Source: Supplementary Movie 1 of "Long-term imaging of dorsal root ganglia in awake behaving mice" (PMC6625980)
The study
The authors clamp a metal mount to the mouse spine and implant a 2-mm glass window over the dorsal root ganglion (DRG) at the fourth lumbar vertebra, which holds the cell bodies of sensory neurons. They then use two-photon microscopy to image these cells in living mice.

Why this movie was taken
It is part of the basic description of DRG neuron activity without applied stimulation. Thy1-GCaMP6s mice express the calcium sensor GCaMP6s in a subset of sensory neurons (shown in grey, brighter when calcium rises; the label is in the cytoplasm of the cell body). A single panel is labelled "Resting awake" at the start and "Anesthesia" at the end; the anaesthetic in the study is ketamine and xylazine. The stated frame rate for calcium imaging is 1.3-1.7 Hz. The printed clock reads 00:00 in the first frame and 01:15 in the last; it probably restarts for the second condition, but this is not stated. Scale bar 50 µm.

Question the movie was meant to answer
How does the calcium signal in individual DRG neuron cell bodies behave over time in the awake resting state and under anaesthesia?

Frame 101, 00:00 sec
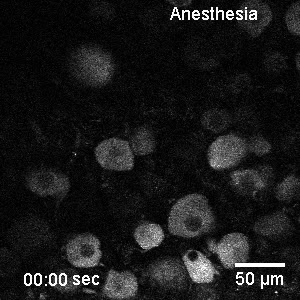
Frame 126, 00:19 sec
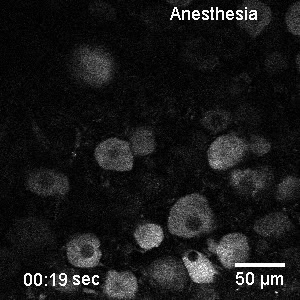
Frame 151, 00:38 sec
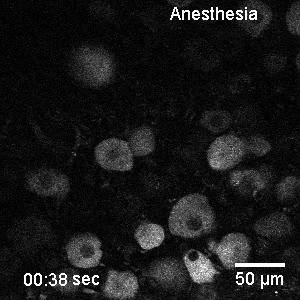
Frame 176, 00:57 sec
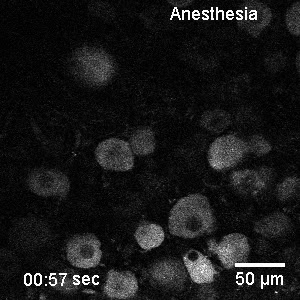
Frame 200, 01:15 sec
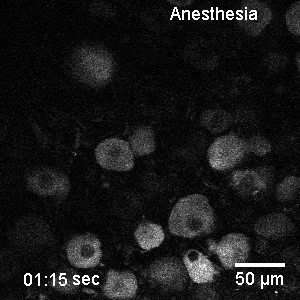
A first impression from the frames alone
A nearly invisible neuron fires once under ketamine and xylazine, the only large event of that condition. Seen (frame-by-frame notes; the contact sheets skip the peak): this soma is almost invisible at 0:40, appears within one frame at 0:41, has mostly faded by 0:44 and does not fire again. Its neighbours keep their outlines and brightness, so a focal shift is unlikely. Inference: the neurons with the largest relative responses may be those with very low resting GCaMP6s signal, so choosing cells by resting brightness would miss them and bias any count of active cells. The event is abrupt with smooth decay, unlike the awake drifts, so it may be a different kind of activity, such as a spontaneous discharge or an isolated response to a breath or twitch.

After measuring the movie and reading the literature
Faint neuron's single flash, already in paper's figure
Under anaesthesia one faint sensory neuron gives a single genuine calcium flash lasting about six seconds, and the authors almost certainly plotted that same flash as the top anaesthesia trace of their Figure 3c.

Not testable here: what triggered the event, whether it was spikes, and whether dim cells are missed in general. These need breathing and limb records and a calcium-independent label.

The first reader saw a real event. Under ketamine and xylazine, a faint neuron between the touching pair and the large central soma brightens within one frame at frame 155 and then fades. Its mean intensity goes from 15.4 ± 0.35 to 32.3, about 48 baseline standard deviations, with a decay time constant of 1.96 ± 0.10 s. The picture moves by at most 0.25 px, twelve neighbouring somata show no step, and no frame is repeated. A focal shift or editing artefact is very unlikely. By one fixed rule, 1 of 38 somata has an event in the anaesthesia segment, this one, and 4 of 35 have one awake.

Two details need correcting. The neuron is not hidden: averages of both conditions show a dim ring with a dark nucleus, and several somata have a lower baseline. And awake activity is not only slow drift: the touching-pair neuron jumps at frame 83. The simplest reading is a brief calcium transient in a dimly labelled neuron lying in the plane.

The decisive step was Figure 3c. Its anaesthesia image is this same field, flipped. Ten landmark cells map onto it with residuals up to 5.5 px and predict this neuron at (329, 463); a dim soma is there at about (330, 470). The top grey trace has one sharp transient at a position equal to frame 155.3 with height about 82%, against 76-79% measured in the movie. The second trace peaks and dips where the touching-pair neuron does. The figure does not label its traces, so the link is inferred from time, size and company. The awake traces were not matched.

The suggested bias is undecided. The Methods say that regions were drawn on 'visually identifiable somas'. Baseline and largest relative change are negatively correlated across somata (rho -0.71 and -0.44), but most of these cells have no event and noise divided by a small baseline gives the same. Among cells with events, the four awake ones are not the faintest, and two of them exceed this cell's raw dF/F, 2.36 and 2.30 against 1.17; background-subtracted values overlap. In this field the authors appear to have included the dim cell. Low but non-zero activity under this anaesthesia is their stated result, 4.3% against 14.1% awake. The finding is real, ordinary, and already in the source paper.

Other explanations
1. Focal shift or a soma moving into the plane: under 2%. Shift at most 0.25 px, neighbours flat; no z-stack exists to close it fully.
2. Repeated, spliced or corrupted frame: under 1%.
3. Response to a breath or twitch rather than spontaneous discharge: cannot be decided; needs breathing and limb records, which are not available. No image movement at 155; the small movement at 170-171 produced no transient in this cell.
4. A different kind of activity from awake: untested, one event cannot show it.
5. Dim cells have the largest relative responses and are missed: mixed. For it: across somata, baseline and largest raw dF/F are negatively correlated, rho -0.71 under anaesthesia (38) and -0.44 awake (35). But dividing noise by a small baseline gives this too, since only 1 and 4 somata have events. Against it: the 4 awake active somata have baselines of 37-129, not the faintest; this cell's raw dF/F, 1.17, is below 2.36 and 2.30 in two brighter awake cells, though above 0.82 in a third; background-subtracted values overlap (2.0-4.4 against 3.2 and 3.2). And here the authors included the dim cell.

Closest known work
Nearest: PMC6625980 (source, passages read): very probably the same event, plotted in Fig. 3c. Left as new: only the remark that the cell is dim.
PMC11058805 (passages read): same group and mouse line, anaesthesia lowers activity, regions on visually identifiable somata; no single dim cell discussed in the passages read.
PMC11017743 (passages read): spontaneous DRG activity with GCaMP6s under urethane and isoflurane; compares with the source's rates and discusses frame rate, anaesthetic and raised baseline.
PMC6709205 (passages read): evoked GCaMP6s transients in parvalbumin DRG neurons ex vivo; looked for strongly labelled cells and says some active neurons may be undetectable.
PMC5106201 (passages read): neurons silent at rest respond after PGE2; functional silence, not resting brightness.

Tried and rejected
Repeated frames; shift, neighbour and background changes; search of both conditions for other hidden events, which found the known awake events; search of the other movies, where injection and movement frames give many hits and some fits are meaningless, so no count is claimed; low baseline against large relative response: a negative correlation that noise alone could give, so it is not used for either side. The awake traces of Fig. 3c, compared by eye with active awake cells, show no clear match. The scale bars of Fig. 3c and the movie seem to disagree by roughly 30% (my reading of), so soma size is uncertain by that much. Could not be run: z-stack, red label, breathing or limb alignment.

